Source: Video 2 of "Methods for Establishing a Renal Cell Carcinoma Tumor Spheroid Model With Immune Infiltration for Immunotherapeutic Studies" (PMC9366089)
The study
The authors develop methods to grow human clear cell renal carcinoma cells as 3D spheroids, add immune cells to them, and use them to test immunotherapies.

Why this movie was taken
It belongs to the live spheroid killing assay, with one video per condition. A 2-day-old spheroid made from 10,000 RCC7 cells sits in a round-bottom cell-repellent well; 100,000 allogeneic human blood mononuclear cells (PBMCs) are added at a 10:1 ratio. Small cells surround the central spheroid here, so this appears to be a PBMC well. The file has no descriptive caption: whether the PBMCs were IL-15-activated or not, and whether nivolumab or pembrolizumab (anti-PD-1 antibodies) was present, is unsure. Single panel, brightfield (grey) with propidium iodide overlaid in red, a marker of dead cells; red background was set to zero on spheroids without PBMCs. Incucyte, 4x objective, one image every 2 h; printed clock from 0 to 5 d 14 h. No scale bar.

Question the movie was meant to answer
What happens to the spheroid's shape and to cell death over time in this culture condition?

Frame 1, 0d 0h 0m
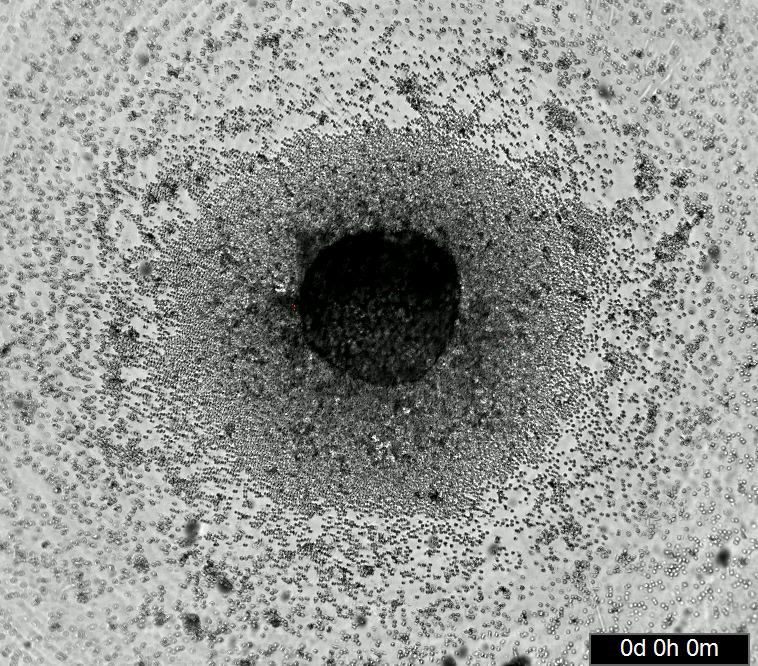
The tumour here is a spheroid of RCC7 kidney cancer cells, held together by cell-cell adhesion and probably matrix because the cell-repellent well offers nothing to grip. It is thick and compact enough to block most transmitted light, and its rounded, sharply bounded outline shows that cohesion is still intact. The small round cells around it are most likely PBMCs: T cells, NK cells, B cells and monocytes from an unrelated donor. They have settled down the curved well into a dense carpet around the tumour, thinning to scattered cells and small clumps farther out, so their crowding here reflects gravity rather than demonstrated homing.

In other systems, NK cells and cytotoxic T cells kill by contact, releasing perforin and granzymes. NK cells can act within hours, whereas resting T cells responding to foreign HLA usually need days to activate and expand. The experiment asks whether such attack loosens and kills the spheroid.

Propidium iodide enters only cells with ruptured membranes and binds their nucleic acids. Only a few specks lie at or over the spheroid, so little death is detectable at the start, although dead cells deep in the core could be masked. The dye cannot by itself distinguish dead tumour cells from dead PBMCs.

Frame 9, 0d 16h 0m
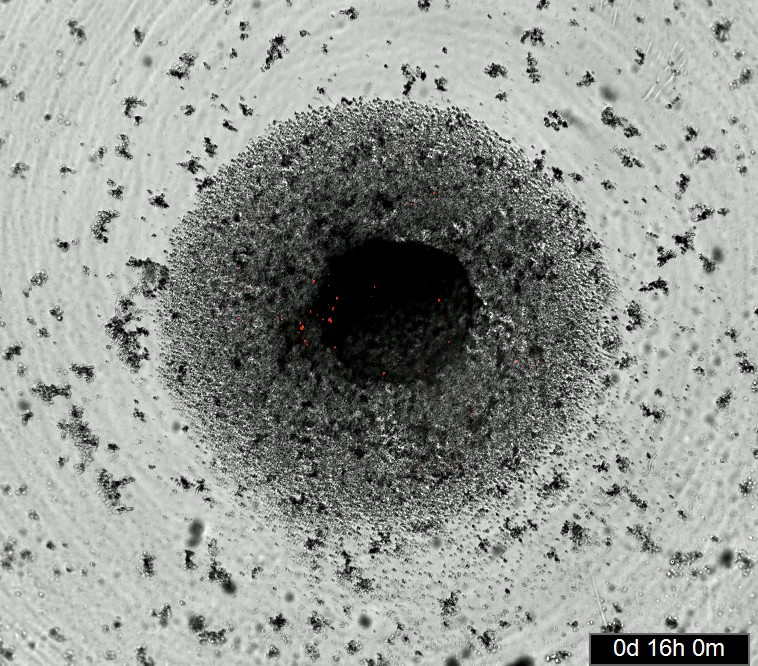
The PBMCs are sorting themselves into cohesive groups, while the tumour remains intact. Mostly within the first 6 h, the scattered cells on the outer well disappear as singles: some probably roll or crawl down into the carpet, which becomes denser with a rounder, sharper margin, and others join compact clumps. Settling can explain the gathering, but clumping also needs cells to stick, probably through integrins such as LFA-1 binding ICAM-1. Clumping alone does not show activation, and after that the arrangement changes little.

Membrane rupture rises slowly and stays sparse. Propidium iodide-positive specks gather mainly at one flank of the spheroid by 14 to 16 h, with a few elsewhere over it and in the carpet. Focal contact killing by NK cells could produce this, but so could PBMCs dying against the tumour. The RCC7 mass is still compact, with only slight changes in outline, so any attack has not yet broken its cohesion.

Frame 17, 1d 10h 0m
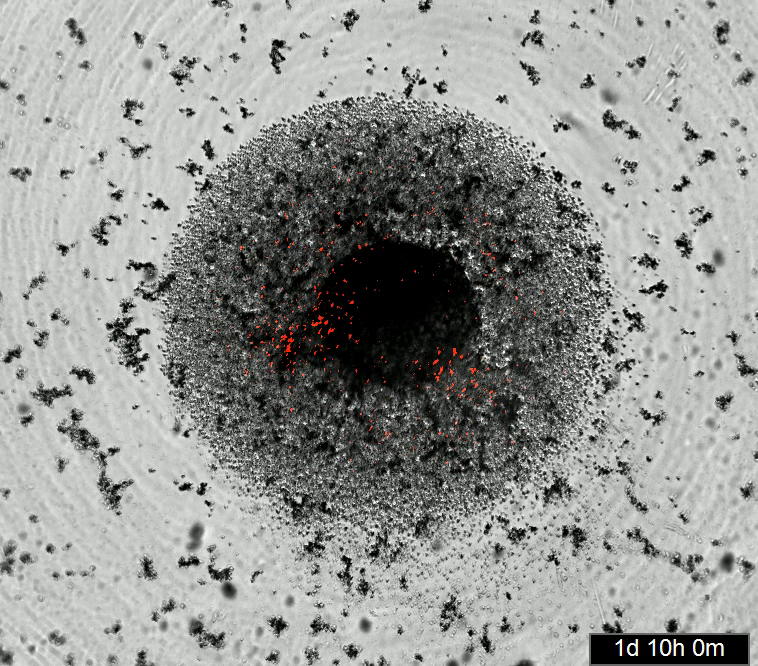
Cells are now dying faster, and mostly where tumour and immune cells meet. Propidium iodide-positive cells change little until about 18 h, then increase at the flank marked earlier. From 22 to 24 h a second focus builds on another side of the spheroid, and by 1 d 10 h both are dense, with scattered dead cells elsewhere. This pattern favours local attack over death spread evenly through the tumour, though the opaque core may hide necrosis. NK cells, or T cells if already primed, could be killing RCC7 cells there; spent PBMCs could also contribute.

Meanwhile the carpet coarsens from an even layer into dark clumps. PBMCs often cluster this way as lymphocytes activate around antigen-presenting cells, but simple adhesion would look similar.

The spheroid remains a compact mass, but its boundary blurs beside the first focus, where dark material extends into the carpet. Tumour cells may be loosening there, or PBMCs piling up; either way, overall cohesion holds.

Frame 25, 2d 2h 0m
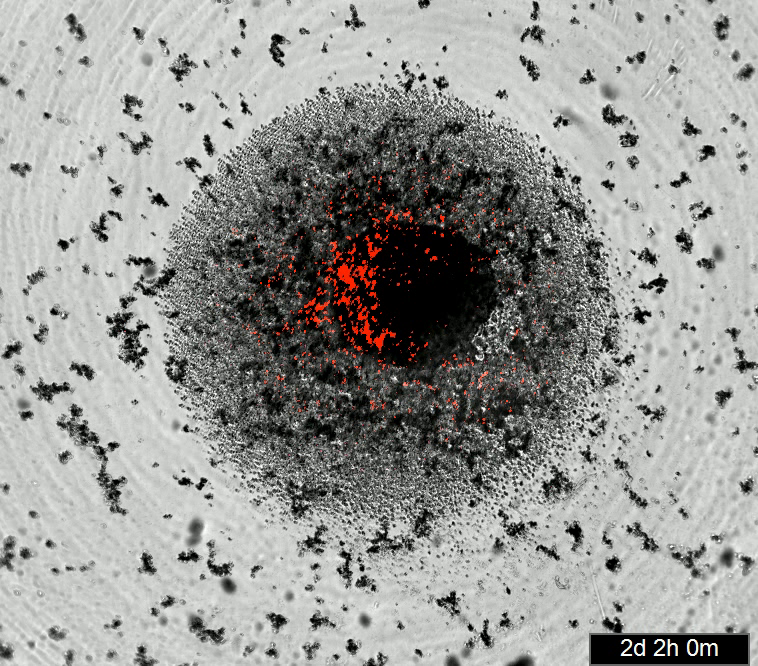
Killing now seems to have moved onto the tumour itself. Propidium iodide-positive cells change little until about 1 d 12 h, then multiply at the first flank, scatter along the spheroid's edges by 1 d 20 h, and merge into a dense band over that flank by 2 d 2 h. Because the band overlies the tumour margin rather than only the adjoining carpet, RCC7 cells are more likely among the dead, though PBMCs dying on the surface cannot be excluded. Neighbouring cells dying in succession fits contact killing by NK cells, perhaps joined by T cells as they activate.

The second focus does not grow: it breaks up into scattered, fainter specks, probably as dead cells fragment, disperse or are engulfed, so attack was not sustained equally on both sides.

The opaque mass shifts slightly away from the dying flank, perhaps through cell loss there or pulling by attached clumps. It remains cohesive. Near it the carpet grows clumpier, while its outer rim stays even.

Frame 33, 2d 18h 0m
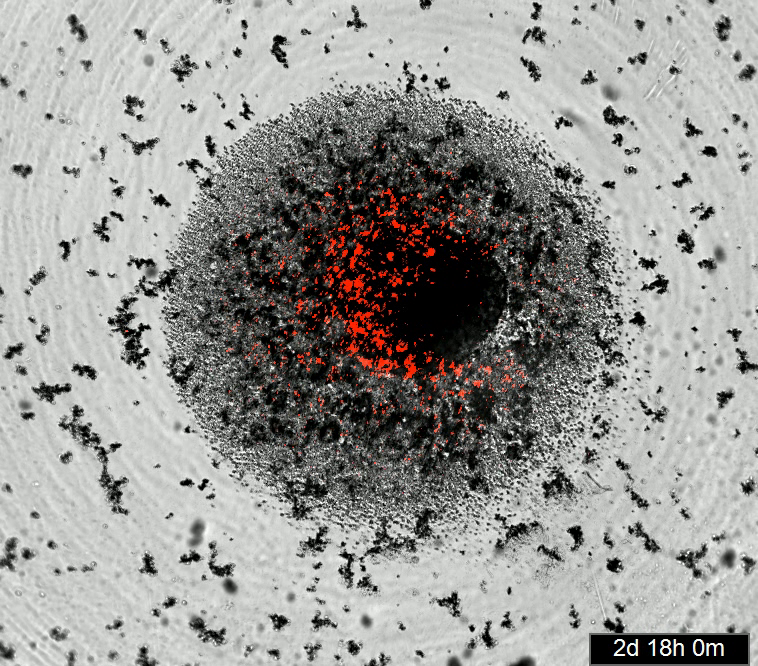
Death is spreading from the first flank across the tumour's face. The dense propidium iodide band persists until about 2 d 8 h, then broadens into many separate patches that cover roughly half the spheroid and extend along its margin by 2 d 18 h. This fits killer lymphocytes moving over the RCC7 surface or into it and hitting new targets, with alloreactive T cells now plausibly joining NK cells. Dead PBMCs stuck to the tumour would look similar in this projection.

The opposite side remains nearly free of dead cells, with a smooth, rounded edge that shifts slightly outward. This asymmetry argues against general nutrient failure as the main cause and suggests uneven immune contact. Dead cells also increase again around the dispersed second focus beside the tumour. The rise starts by 2 d 4 h and becomes plain from 2 d 12 h, more than doubling the stained area there by 2 d 18 h, so death at that site had paused rather than ended.

PBMC clumps grow darker and spread toward the carpet's outer rim, consistent with continuing activation but not proof of it. The spheroid still holds together.

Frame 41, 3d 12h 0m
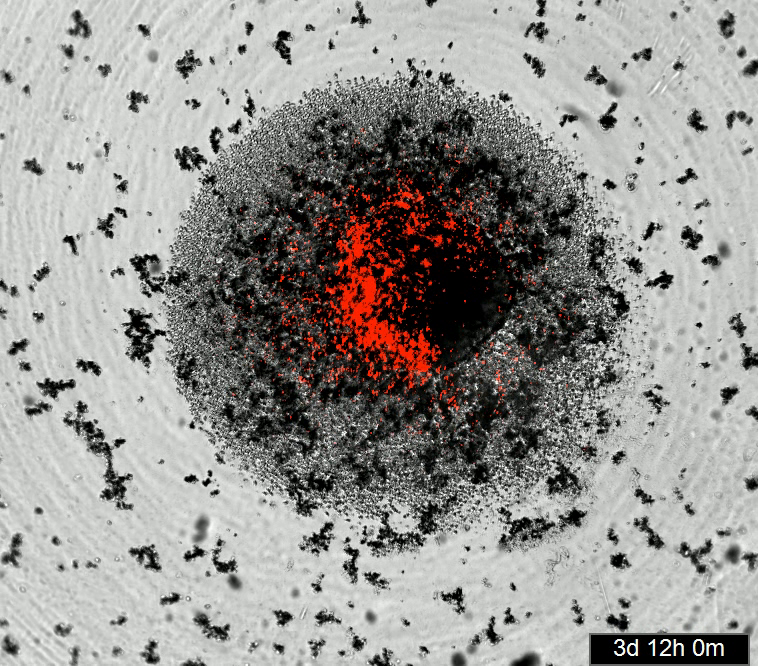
Death is concentrating at the first flank while also reaching further over the tumour. Propidium iodide-positive patches merge into a dense crescent along that margin by about 3 d, which thickens by 3 d 10 h, and smaller dead spots increasingly dot the face toward the spared side. Repeated killing where lymphocytes are already engaged, plus some moving on to fresh targets, would produce both. Dead cells that stay stuck also keep their stain, so the crescent partly records past deaths, and dying PBMCs may add to it.

The dead cells beside the tumour thin out again, so losses there remain transient or their debris is cleared.

PBMC clumps enlarge and press closer to the spared side. Its smooth, rounded edge persists until about 3 d 10 h, then becomes partly obscured and flatter by 3 d 12 h. Immune cells are probably covering it, although early loosening of RCC7 cells is possible. A compact core remains, so extensive death has still not dispersed the spheroid.

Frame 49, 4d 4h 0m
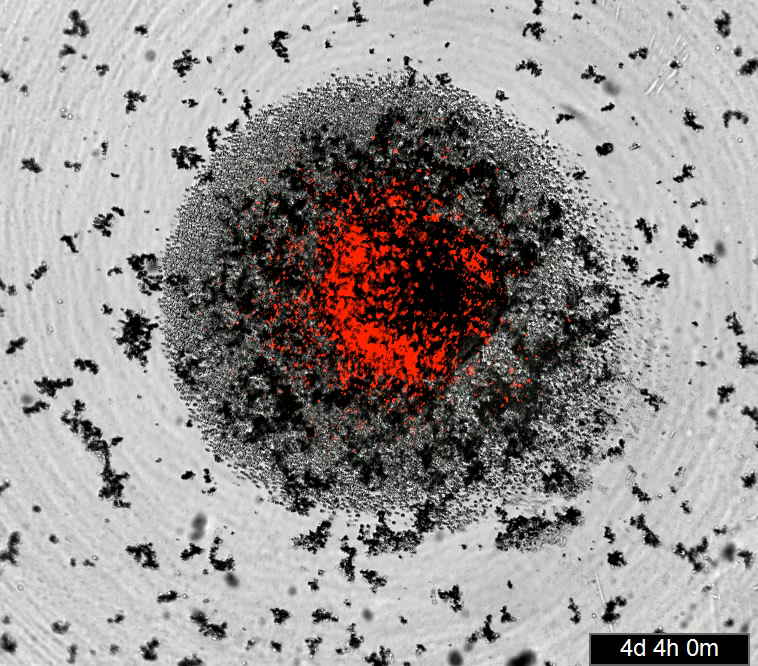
Killing now reaches the side of the tumour that had been spared. Propidium iodide-positive cells form a small new group there by about 3 d 18 h, and by 4 d 2 h to 4 d 4 h they line much of that margin. Meanwhile the first crescent broadens across the tumour's face, leaving a shrinking, mostly unstained patch between the two zones. The new group arises beside PBMC clumps touching the tumour, so lymphocytes are probably engaging fresh RCC7 cells there rather than only extending the first attack. Activated T cells are plausible contributors this late, but exhausted medium could now weaken tumour and immune cells alike, and dead PBMCs may again be included. The unstained patch need not be healthy, because apoptotic cells exclude the dye until their membranes fail.

The spared edge is distinct and rounded again from 3 d 14 h, so its earlier blurring was probably passing immune cover rather than loosening. It looks straighter by 4 d 4 h, yet the dying tumour still coheres.

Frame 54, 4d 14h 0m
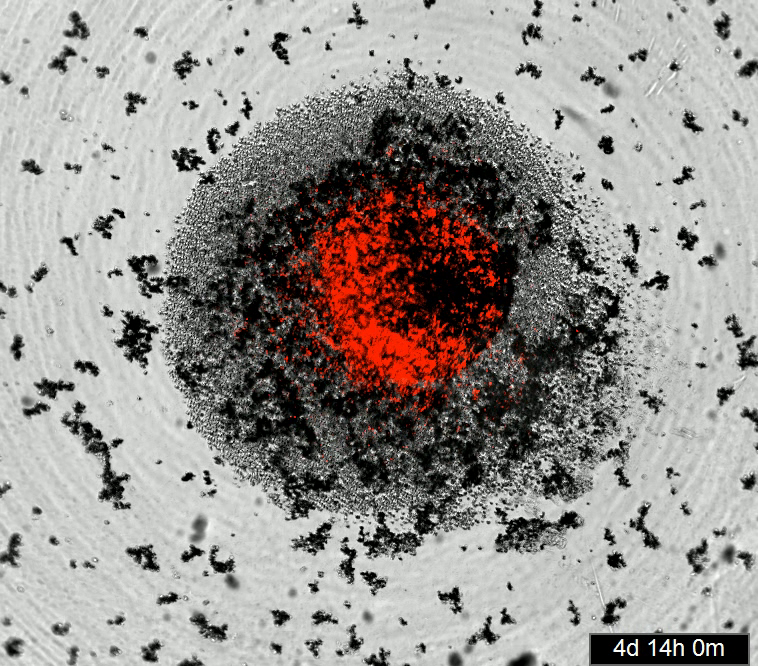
Death now nearly encircles the tumour. By about 4d 8h, propidium iodide-positive cells bridge the first crescent and the newer group across both intervening margins. They then grow denser, especially over the originally attacked side. An eccentric, sparsely stained patch remains near the late-attacked edge. Fresh killing by lymphocytes spreading around the RCC7 surface could explain this, as could cells hit earlier reaching membrane rupture only now. With death this widespread, exhausted medium is harder to exclude, although the uneven pattern still suggests local history matters.

PBMC clumps draw closer around the tumour on the far side from the second focus, leaving a wider, even outer rim, while beside the late-attacked edge they give way to a finer carpet. Adhesion and crawling probably drive this rearrangement. Dead cells scattered in the carpet become sparser.

The straighter edge noted at 4d 4h was not lasting: it is rounded again by 4d 14h, so the largely dying spheroid still coheres, perhaps held by matrix and residual adhesion.

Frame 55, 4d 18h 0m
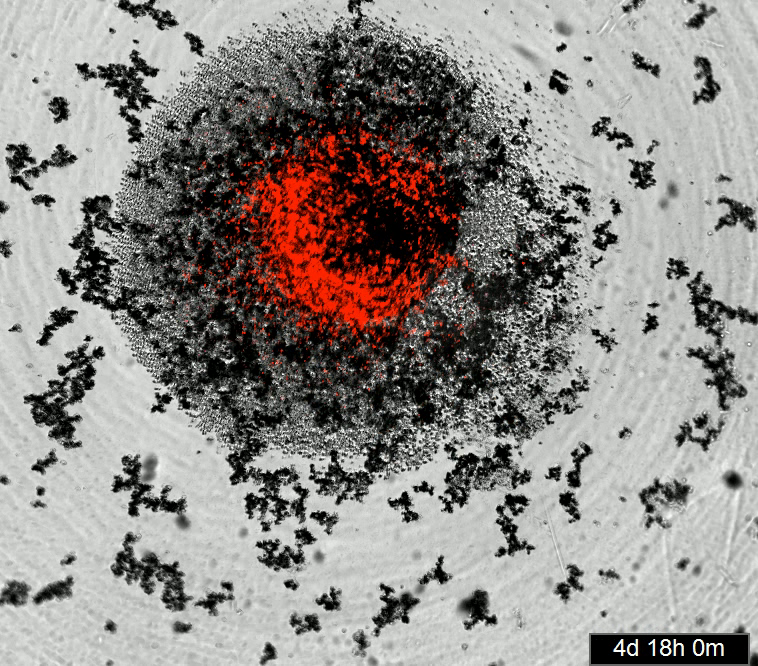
Dead cells now form more of a ring around the tumour, rather than broadly covering its face. The propidium iodide crescent strengthens along the originally attacked flank, while staining thins over the middle, where coverage falls from more than half to just under half. The total stained area hardly changes, so this is mainly redistribution rather than loss of dead material. Loosely held dead cells on the face may have slid toward the flank or been covered by dark clumps; slight tilting of the tumour would look similar. More specks lie in the carpet just outside the crescent, which fits some shedding, though fresh PBMC death would look the same.

Marks on the well itself are displaced by about the same distance as the tumour, so the plate was repositioned and the tumour did not migrate. The same handling probably disturbed the PBMCs: clumps spread into the carpet's even outer rim, and those outside it stay similar in number but cover roughly three-quarters more area. Merging alone cannot explain that gain, so cells were probably swept out of the carpet or in from elsewhere and held together by adhesion. The rounded late-attacked edge persists and the dead pattern keeps its orientation within a few degrees, so even now the spheroid coheres.

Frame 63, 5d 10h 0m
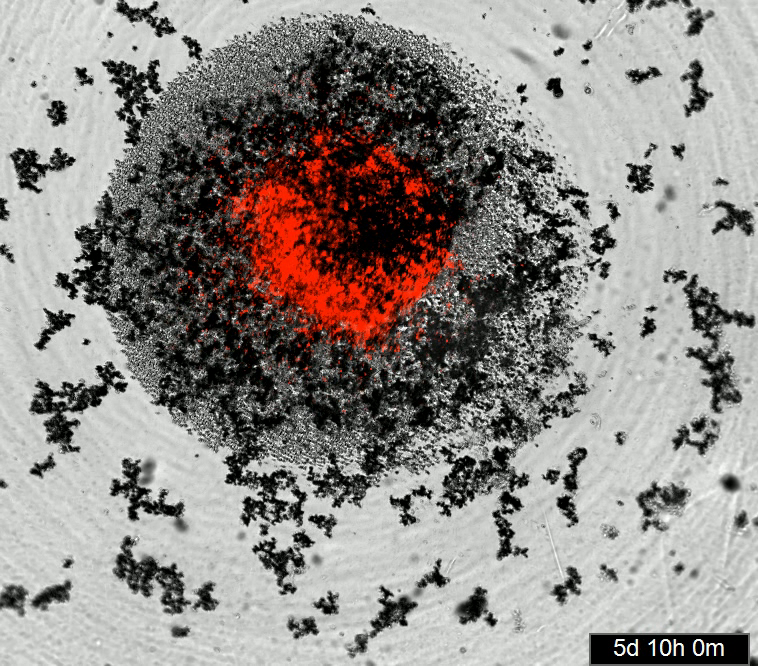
The dying flank is consolidating and spreading outward, while staining keeps thinning over the tumour's middle. By about 5d 0h to 5d 2h, propidium iodide-positive cells that were separate grains merge into a thicker, more continuous crescent that bulges into the carpet, and after that change is slow. More RCC7 cells losing membrane integrity would fill the gaps. The bulge suggests that dead tissue is loosening or swelling, or that dead PBMCs are accumulating against it.

The thinning seen at 4d 18h is not reversed: coverage over the middle falls further, from just under half to a little over a third, even as the total stained area grows slightly. Dead cells on the face may be shifting into the crescent, or dark clumps may be covering them. Dead cells also form denser patches on the margin opposite the crescent's lower arm, but the eccentric dark patch, toward the late-attacked edge, does not fill. Its cells may be intact, dying without rupture, or hidden by overlying cells, so survival is unproven. The outline grows more angular, probably through uneven loosening, yet the mass still does not scatter.

The carpet's rim evens out beyond that margin and shifts outward beside the first flank, while most outlying clumps keep their places. Slow crawling or settling could do this.

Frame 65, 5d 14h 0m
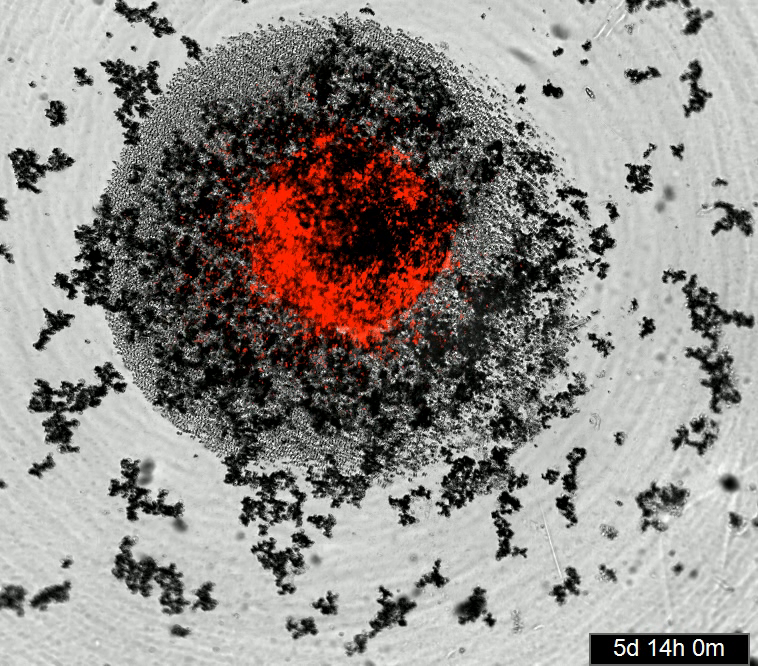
The tumour is now in a slow late phase, in which the established pattern of death changes only modestly. The propidium iodide crescent along the first flank persists almost unchanged. More positive cells appear along the late-attacked edge and around the eccentric unstained patch, so the ring of dead cells is nearly closed and the dark patch is slightly smaller. Cells injured earlier are probably losing membrane integrity, with some continued contact killing possible. The patch still does not fill, so whether any RCC7 cells survive there remains open.

The PBMC carpet and outlying clumps barely rearrange, which fits firm adhesion and perhaps failing motility in spent medium.

Over five and a half days, death began focally where tumour met immune cells and spread around the tumour without scattering it. Extensive membrane rupture therefore need not dismantle a spheroid. Companion wells with tumour but no PBMCs stay compact and almost free of stain for the same time, although their background signal was set to zero. That supports the PBMCs as the source of this death, while any effect of IL-15 or anti-PD-1 cannot be judged because the wells are unlabelled.

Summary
The RCC7 spheroid holds together by cell-cell adhesion and probably matrix, while PBMCs settle around it as a carpet at 0 h. Within about 6 h most outlying PBMCs join the carpet or form cohesive clumps; clumps within the carpet later coarsen, which fits lymphocyte activation or simple adhesion. Propidium iodide marks few ruptured cells until about 18 h. Death then rises at one flank where tumour and PBMCs meet, with a second focus beside the tumour that disperses and partly rebuilds from 2d 4h. By 2d 2h a dense band overlies the first flank. It spreads over roughly half the tumour by 2d 18h and thickens into a crescent by 3d 12h, while the opposite side stays largely spared. That side is lined with dead cells by 4d 4h, and death nearly encircles the tumour by 4d 14h. After the plate is moved, by 4d 18h, the crescent consolidates while staining thins over the middle, and total staining then rises only slowly. Contact killing by NK cells, later perhaps joined by alloreactive T cells, is the likeliest driver. The spheroid never scatters.

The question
The movie answers the question largely for this well. Shape: the spheroid starts compact and rounded (0d 0h), becomes blurred along the dying flank (2d 2h, 3d 12h) and ends more angular, yet remains one mass (5d 14h). PBMC cover hides its true edge, so shrinkage or loosening cannot be measured reliably. Death: propidium iodide goes from a speck to a flank band (2d 2h), a crescent (3d 12h) and a nearly closed ring around an eccentric unstained patch (5d 14h). The stain does not separate RCC7 cells from PBMCs.

Companion movies help. Two wells with tumour but no PBMCs (Videos 1 and 4) stay compact and almost unstained to the end, although their background was set to zero, so the death here probably needs PBMCs. Another PBMC well (Video 5) dies at about the same pace, also mainly from one side. Two others (Videos 3 and 6) are covered by stain within about 12 h, and the stained mass later expands. Because IL-15-stimulated NK cells kill pancreatic cancer cells better than resting ones [PMC5593617], the fast wells are probably the IL-15-activated PBMCs and this well the non-activated kind. That is an inference, since no file names its condition, and any anti-PD-1 effect cannot be judged.

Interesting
First, death starts on one flank and reaches the opposite side roughly two days later, and Video 5 is also lopsided. A few early killers may seed a local attack that recruits others, or PBMC contact may be uneven. I am confident of the asymmetry, but not its cause. Replicate wells, differently labelled NK cells, T cells and RCC7, and depletion of each lymphocyte type would test this.

Second, an eccentric patch toward the late-attacked side never fills with stain, and coverage of the middle falls from more than half at 4d 14h to about a third at the end while the total stained area does not fall. Dead cells may have shifted toward the crescent or been covered by clumps, so a dark middle need not mean survival. Cleared sections or confocal imaging for CD45, cleaved caspase-3 and viability, plus regrowth of dissociated cells, would decide.

Third, PBMC clumps far from the tumour contain almost no propidium iodide-positive cells, whereas death concentrates at the tumour. This argues moderately against general PBMC death, although dense clumps could hide stain. Viability and CD69 or CD25 flow cytometry on separately collected clumps, alongside PBMC-only wells, would test it.

